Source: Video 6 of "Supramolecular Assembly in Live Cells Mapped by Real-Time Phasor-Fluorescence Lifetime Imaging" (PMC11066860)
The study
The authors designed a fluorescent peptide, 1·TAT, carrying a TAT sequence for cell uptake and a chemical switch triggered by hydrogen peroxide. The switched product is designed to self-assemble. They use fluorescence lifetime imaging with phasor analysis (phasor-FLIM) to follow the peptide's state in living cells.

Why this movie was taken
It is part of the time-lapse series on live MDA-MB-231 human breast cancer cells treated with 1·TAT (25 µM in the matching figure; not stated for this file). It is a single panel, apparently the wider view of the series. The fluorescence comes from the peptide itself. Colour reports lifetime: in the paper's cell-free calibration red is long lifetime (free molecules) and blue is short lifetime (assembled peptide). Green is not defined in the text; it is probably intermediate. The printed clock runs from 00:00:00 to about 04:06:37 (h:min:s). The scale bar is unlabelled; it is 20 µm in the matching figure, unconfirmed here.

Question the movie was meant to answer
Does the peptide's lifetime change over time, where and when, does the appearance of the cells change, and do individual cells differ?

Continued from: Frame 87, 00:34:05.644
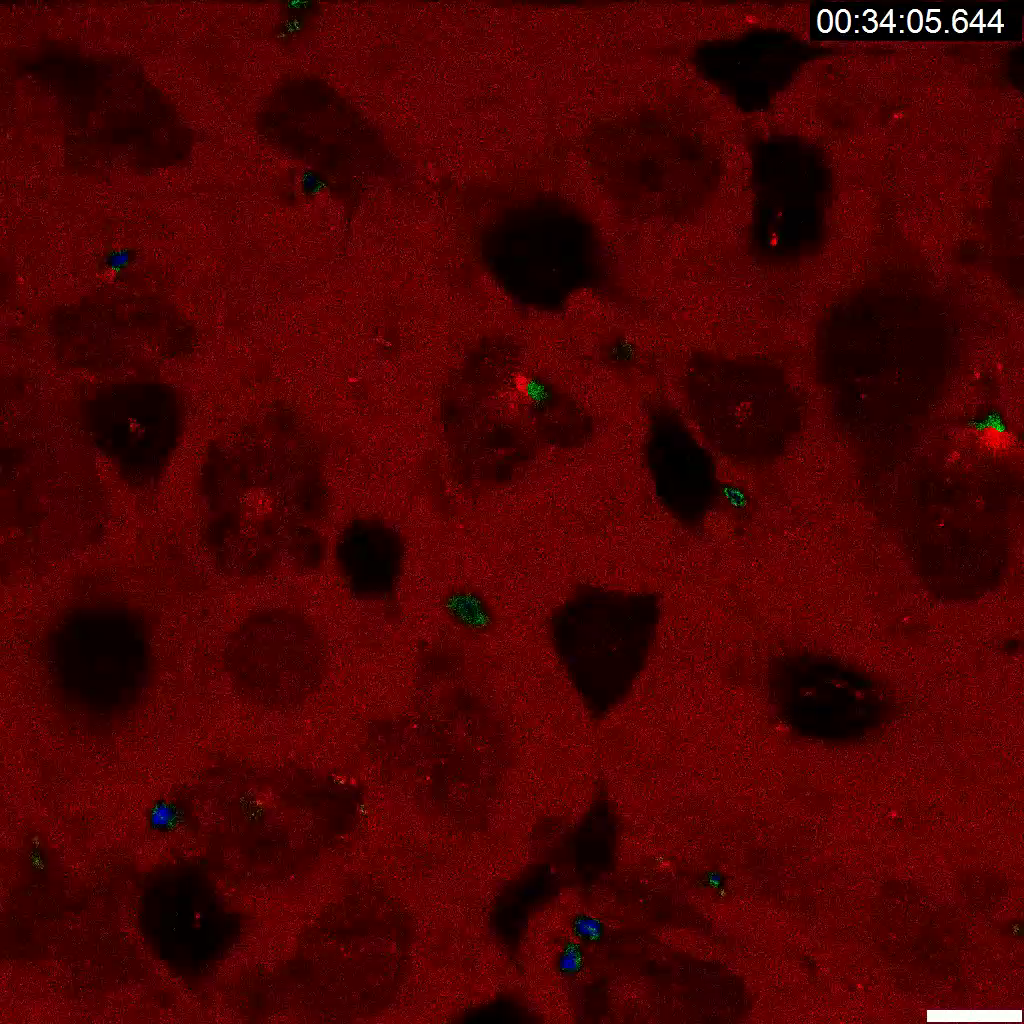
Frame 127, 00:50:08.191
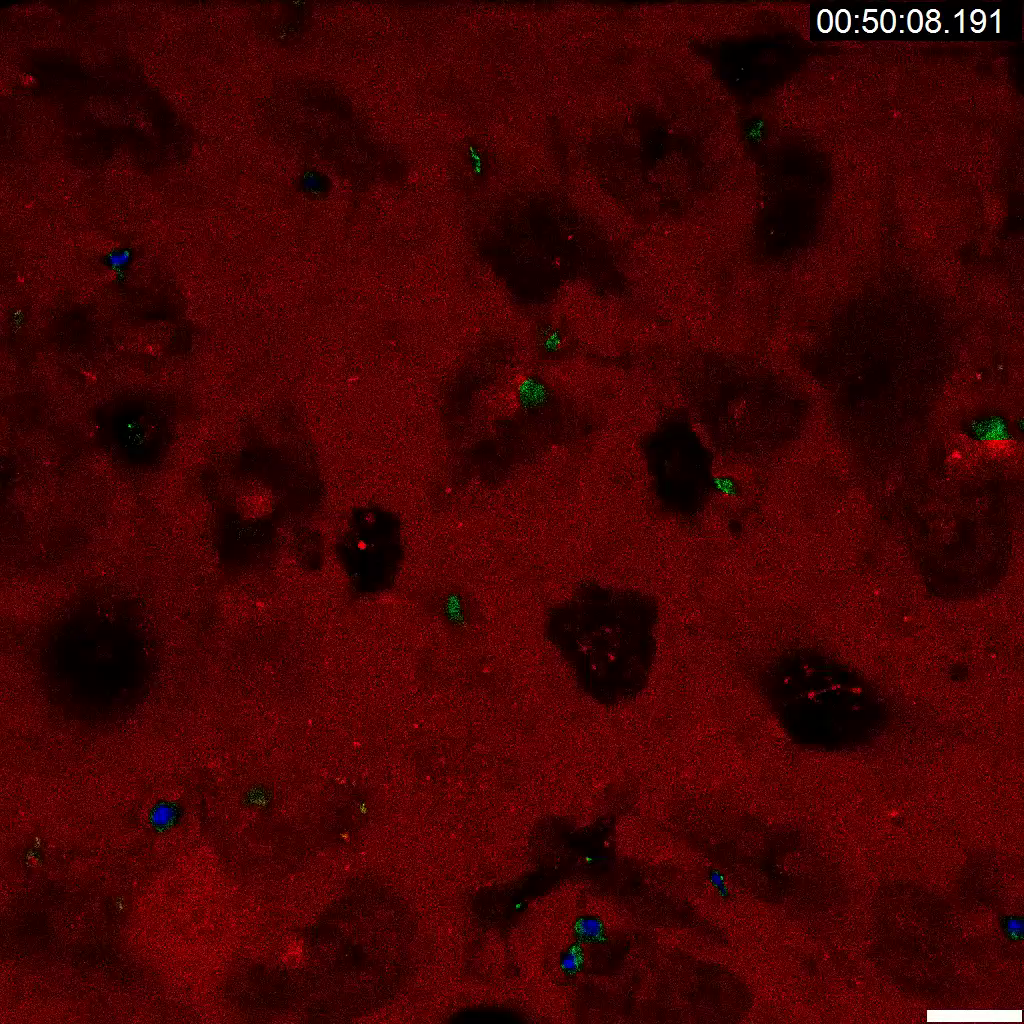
Another cell has lost its barrier to the peptide. The dark cell at lower left still excludes it at 36 minutes, reaches about half of the medium's level by 40, matches it near 46 and is about 1.3 times as bright by 50. Its neighbours do not follow, so focus alone is unlikely; membrane failure followed by binding inside is probable. Its signal stays long-lifetime, so again filling precedes any detectable assembly.

Other cells load vesicles instead. The large central cell gains long-lifetime puncta as it loses its lower taper and thin tether, and the lower-right oval cell gains more, which read intermediate near 46 minutes and long again at 50. The small rounded cell between the large central cell and the pale cell at left acquires a persistent bright punctum and a scalloped outline, possibly blebbing.

The central patch of the broad lower-left cell is now intermediate, strengthening the earlier hint. The patch in the cell above the large central one becomes mostly intermediate, while the pale left cell's stays long. Tiny intermediate spots in a contracted cell at the bottom and in the dark left cell are too recent to judge.

Peptide also forms a new deposit in the lower-right corner cell, intermediate at about 36 minutes and mostly short by 42. It appears just after that cell lost its excess peptide, so barrier failure preceded it there.

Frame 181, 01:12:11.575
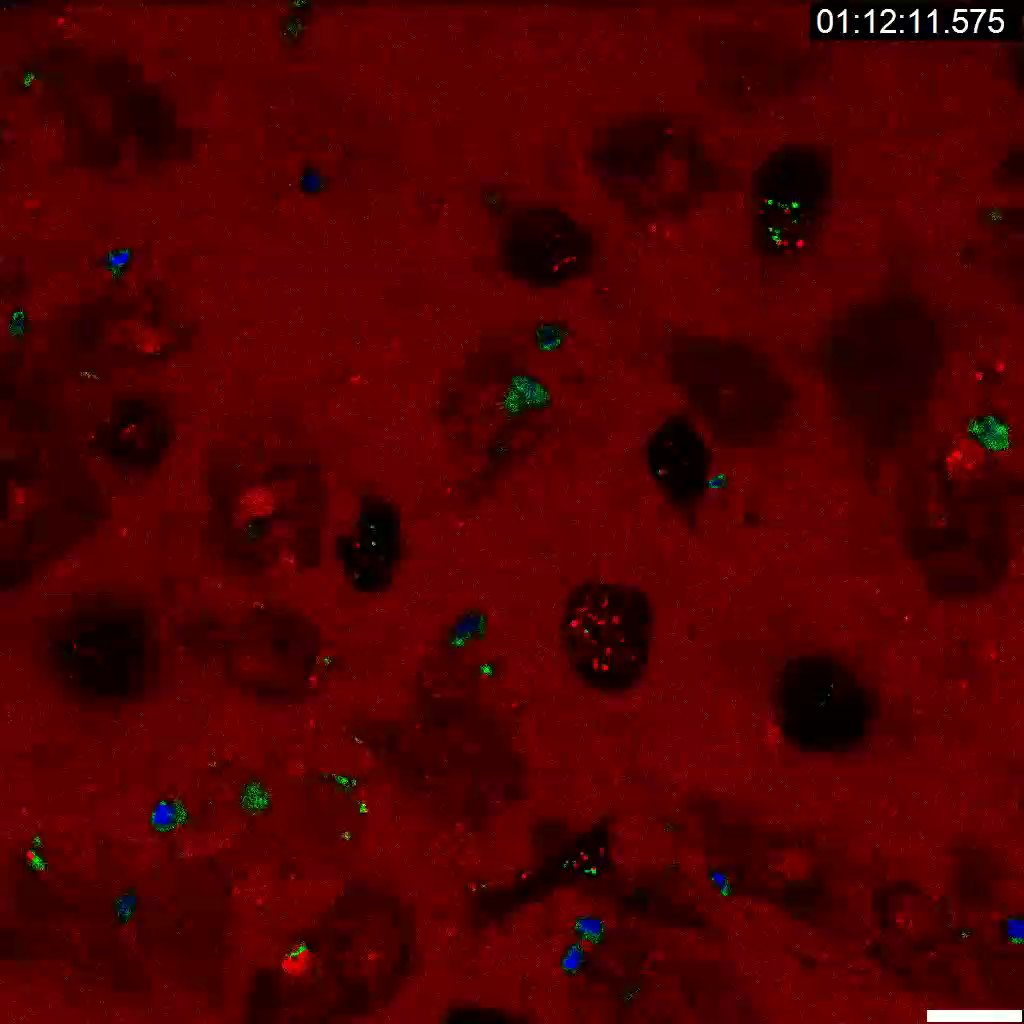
A cell at the top that had excluded peptide for nearly an hour loses its barrier. Its interior rises from about a tenth of the medium at 52 minutes to 40% at 54, 80% at 56 and about 1.3 times at 60 to 64, then falls to 70% by 68. The filled lower-left cell drops back between 56 and 60. This repeated rise above the medium and fall fits entry with brief binding, followed by leakage; a pale profile remains after the fall, so complete detachment is unlikely for the top cell.

Intact cells are instead collecting peptide in vesicles. The upper-right oval cell loads long-lifetime puncta by about 54 minutes; from 60 onward intermediate-lifetime ones recur beside them, and by 72 the two kinds sit in separate clusters. Peroxide-triggered switching, acidity or crowding in maturing endosomes could each cause this. The contracted bottom cell also gains mixed puncta. Yet the large central cell, now rounded, accumulates many more that stay mostly long, so loading alone does not ensure conversion. Its lower-right neighbour rounds and loses most puncta, perhaps only from the focal plane.

Failed cells gain deposits. At the edge of the emptied lower-left cell, a faint spot becomes intermediate by 64 minutes and partly short by 72. A pale cell beside it, brighter than the medium at 14 to 16 minutes, holds a long-lifetime patch that grows through the hour and only now gains an intermediate edge.

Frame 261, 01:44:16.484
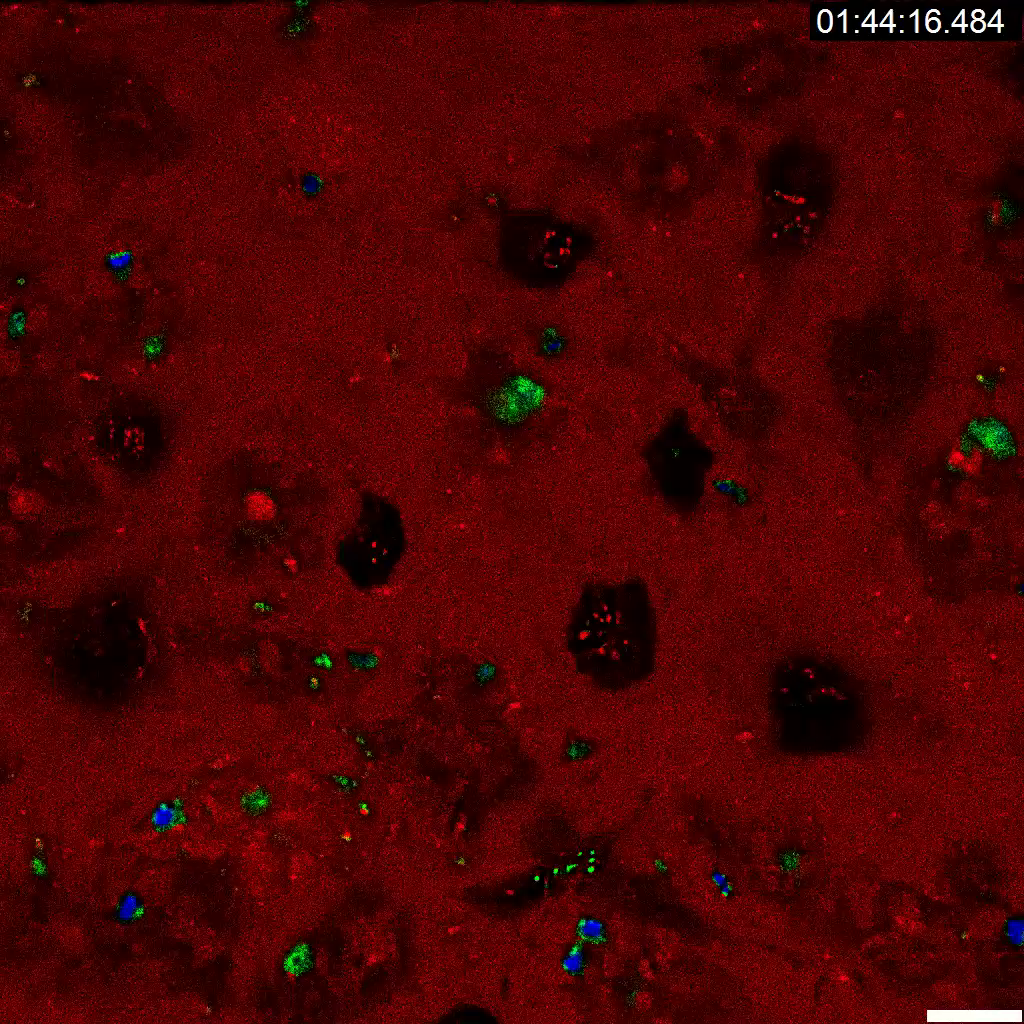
The contracted bottom cell now gives the clearest case of peptide changing state in vesicles of a cell that still excludes free peptide. Its mixed puncta become mostly intermediate-lifetime by about 92 minutes and stay so through 104, which suggests partial assembly or crowding, but does not identify peroxide as the trigger. Elsewhere the change is not stable: the large central cell carries some intermediate-lifetime puncta between about 82 and 98 minutes, and both it and the upper-right oval cell show almost only long-lifetime ones at 104. My reading of conversion in the oval cell is therefore weaker; vesicles moving through focus, or fresh free peptide, could explain the reversal.

Other dark cells still load free peptide, with clearer puncta in the upper central, left and lower-right cells.

Larger patches convert in the pale cells. The bottom patch turns from nearly all long to nearly all intermediate within about six minutes, near 82 to 88, whereas the pale left cell's patch flickers between the two. The patch in the cell above the large central one keeps growing, roughly doubling its intermediate-lifetime area since about an hour, and the right-edge one also enlarges. Both remain mostly intermediate, so reaching short lifetime is not inevitable, or more peptide is being added than converted. The loose clump drifts leftward and turns from short to intermediate, probably changing orientation or focus rather than disassembling.

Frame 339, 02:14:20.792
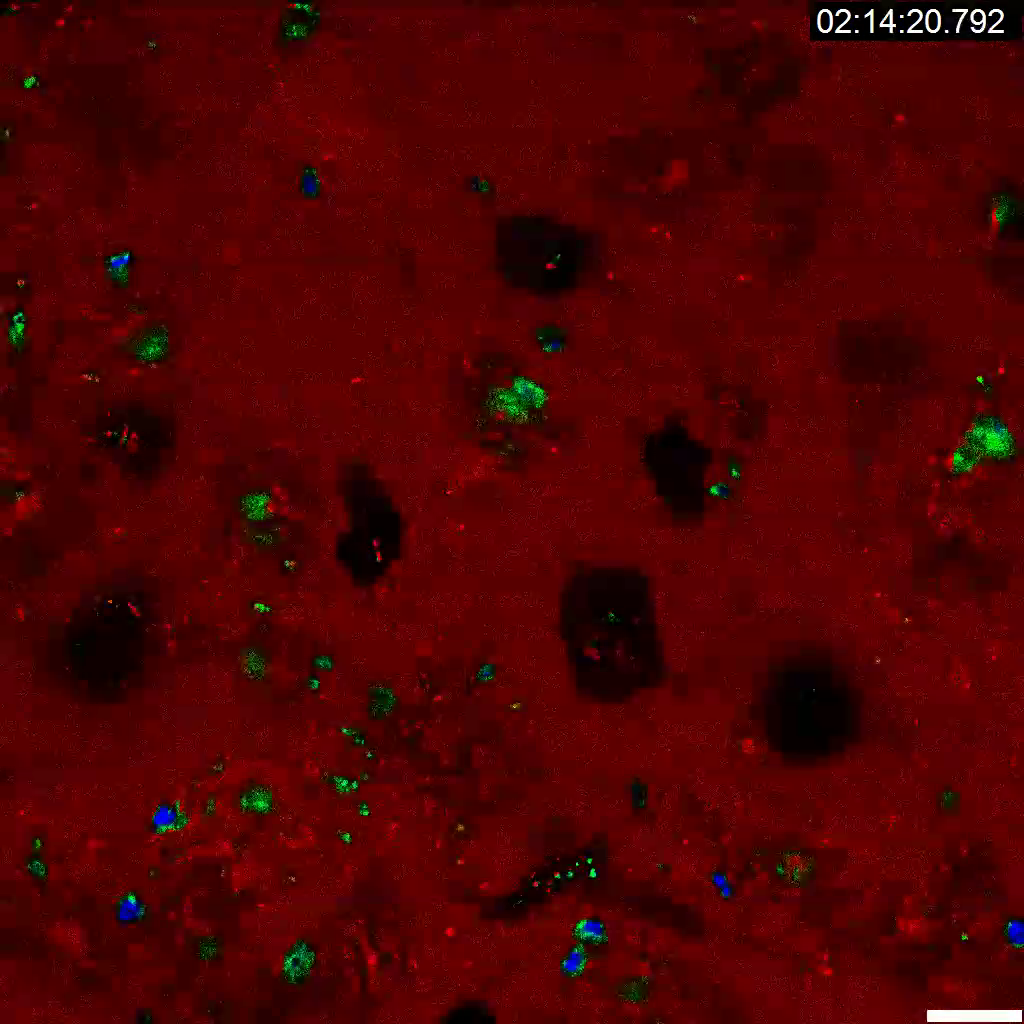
The upper-right oval cell has lost its membrane barrier and follows the same course as the earlier failures. Its interior rises from about 30% of the medium near 1:50 to half at 1:54, matches it by about 2:04 to 2:06 and is about 1.4 times as bright at 2:10, then falls to about 70% by 2:14. Its long-lifetime puncta stay in place and sharp at first, which makes refocusing or detachment unlikely. The puncta then dim, briefly look mixed around 2:00 and are gone by 2:08, just before the peak. Leakage from damaged vesicles would explain this, and the vesicles could supply part of the excess signal. Short-lifetime peptide does not precede the failure, so large-scale assembly is not evidently its cause.

The contracted bottom cell regains long-lifetime puncta among its intermediate ones, so I overstated how settled that conversion was; fresh uptake or vesicle movement could mix them. The large central cell's puncta grow dimmer, with a few intermediate.

At the right edge, the deposit's long-lifetime part goes back and forth before reading mostly intermediate by 2:14, suggesting slow, uneven maturation. The mostly short-lifetime deposits at lower left and along the bottom persist, consistent with stable aggregates.

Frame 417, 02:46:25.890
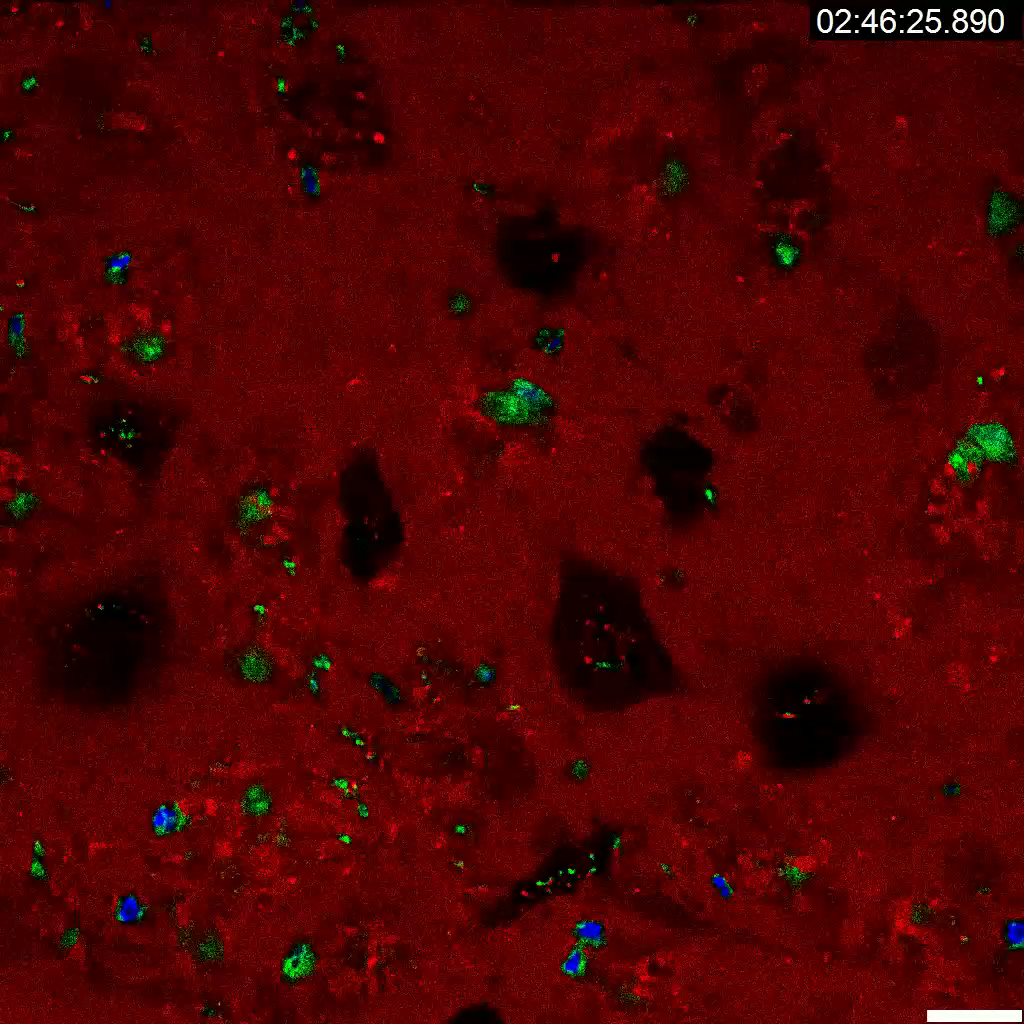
The failed upper-right oval cell now collects peptide in a compact deposit. It persists as a pale profile, and at its lower part, close to where its puncta had been, a long-lifetime spot at 2:24 becomes a persistent intermediate patch from 2:30, still growing at 2:46. The deposit appears about 14 minutes after the cell was at its brightest, so here too barrier failure comes before visible conversion. Binding to exposed contents, crowding or assembly could shorten the lifetime.

The surviving cells keep their barrier to free peptide, and the large central cell is remodelling its shape. It draws out a point at its lower right from about 2:20 and stays angular, so its earlier rounding was reversible contraction, not commitment to death. Regained adhesion would explain this, though focus may contribute. No dark cell fills in this interval.

Vesicle contents remain mixed. The lower-right oval cell regains long-lifetime puncta, steadily visible from about 2:36, whereas the dark left cell's puncta read intermediate at 2:40 and 2:46. Intermediate ones also appear among the central cell's. The contracted bottom cell's puncta are again mostly intermediate.

The left-edge deposit shows a short-lifetime part again, as it had on and off since about 1:26, so this is not new maturation. Mature aggregates persist, still without broad short-lifetime filling of cells.

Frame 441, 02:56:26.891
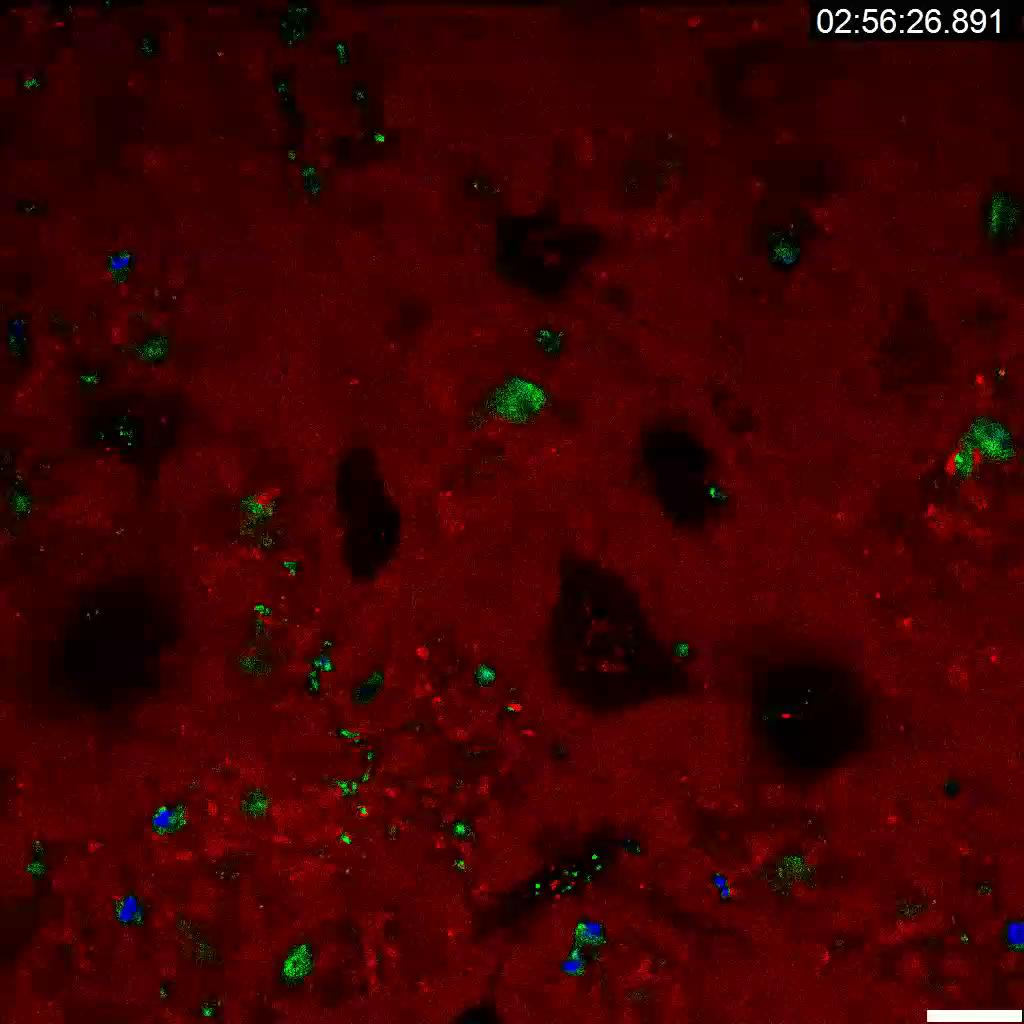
The surviving cells still exclude free peptide, and their vesicle contents show no settled switch. The sudden dimming of the whole bath between about 2:54 and 2:56 is probably a change in focus or detection, because the dark cells do not fill as it happens. The contracted bottom cell holds mostly intermediate-lifetime puncta until 2:54, then a mixture with long-lifetime ones. The large central and lower-right oval cells also alternate, as expected if different vesicles cross the focal plane. The dark left cell was mixed again at 2:48, so its shift to intermediate lifetime was not a stable conversion. The lobed cell above the central one becomes a smoother oval by about 2:54, probably by retracting protrusions.

The new deposit under the pale upper-right cell gains short-lifetime parts from 2:48, consistent with assembly, but they fluctuate. Patches in the deposit above the central cell come and go too, while compact short-lifetime cores at lower left and along the bottom persist. Partial assembly sampled at varying depths could explain both behaviours.

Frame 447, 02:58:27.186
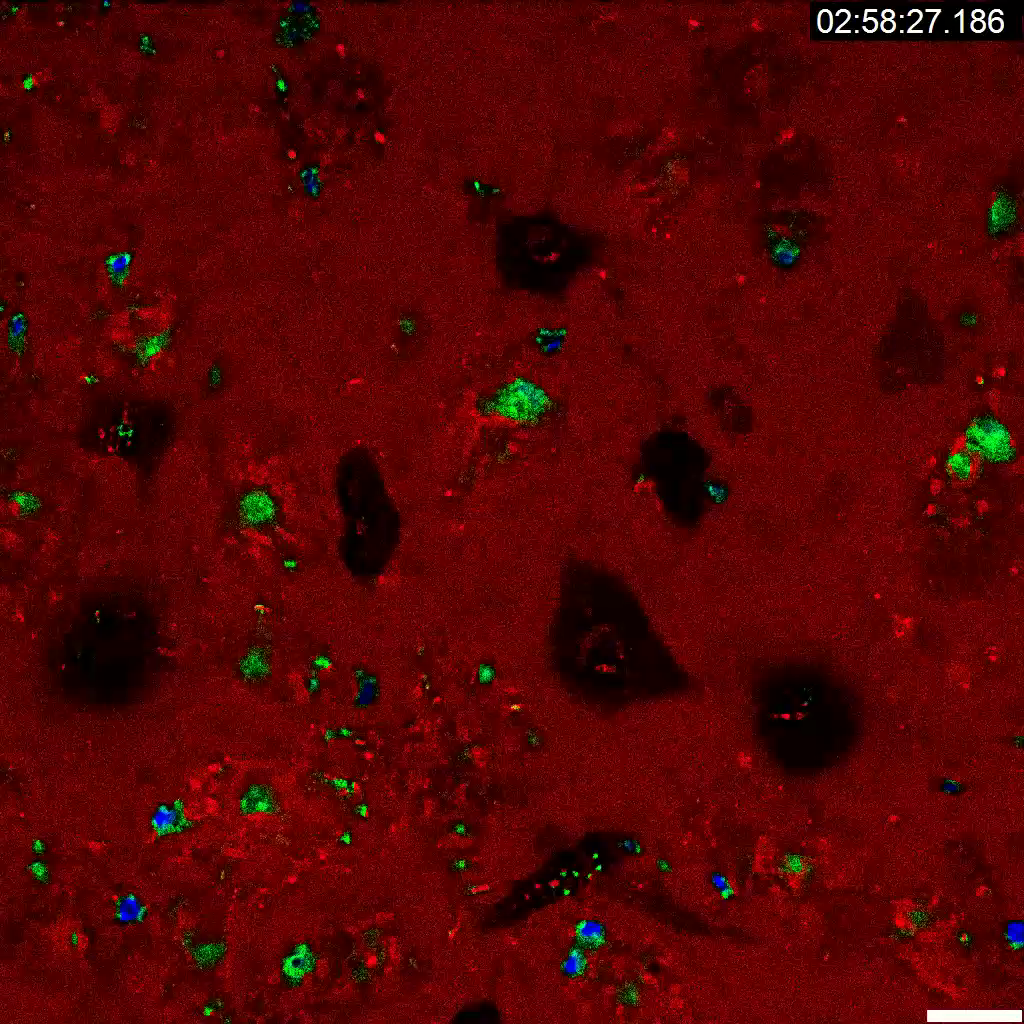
The dark cells keep their membrane barrier while the bath returns to its earlier brightness, which supports my reading that the dimming was a shift in focus or detection, not a loss of peptide. Pale, flat cells and their long-lifetime puncta reappear at the same time, especially near the top and bottom, so these puncta are probably not new uptake. The oval cell above the large central one again has small lobes, so the earlier smoothing need not have been retraction.

The sharper plane shows long-lifetime puncta curving around a dark area in the large central cell, consistent with endosomes gathered around the nucleus. The contracted bottom cell stays mixed, and the dark left cell again carries long-lifetime puncta beside intermediate ones.

Several deposits look shorter-lived at once, and a mixed patch left of the narrow dark cell now reads uniformly intermediate. Such synchrony favours a new depth over sudden assembly. The compact short-lifetime cores persist, supporting stable aggregates.

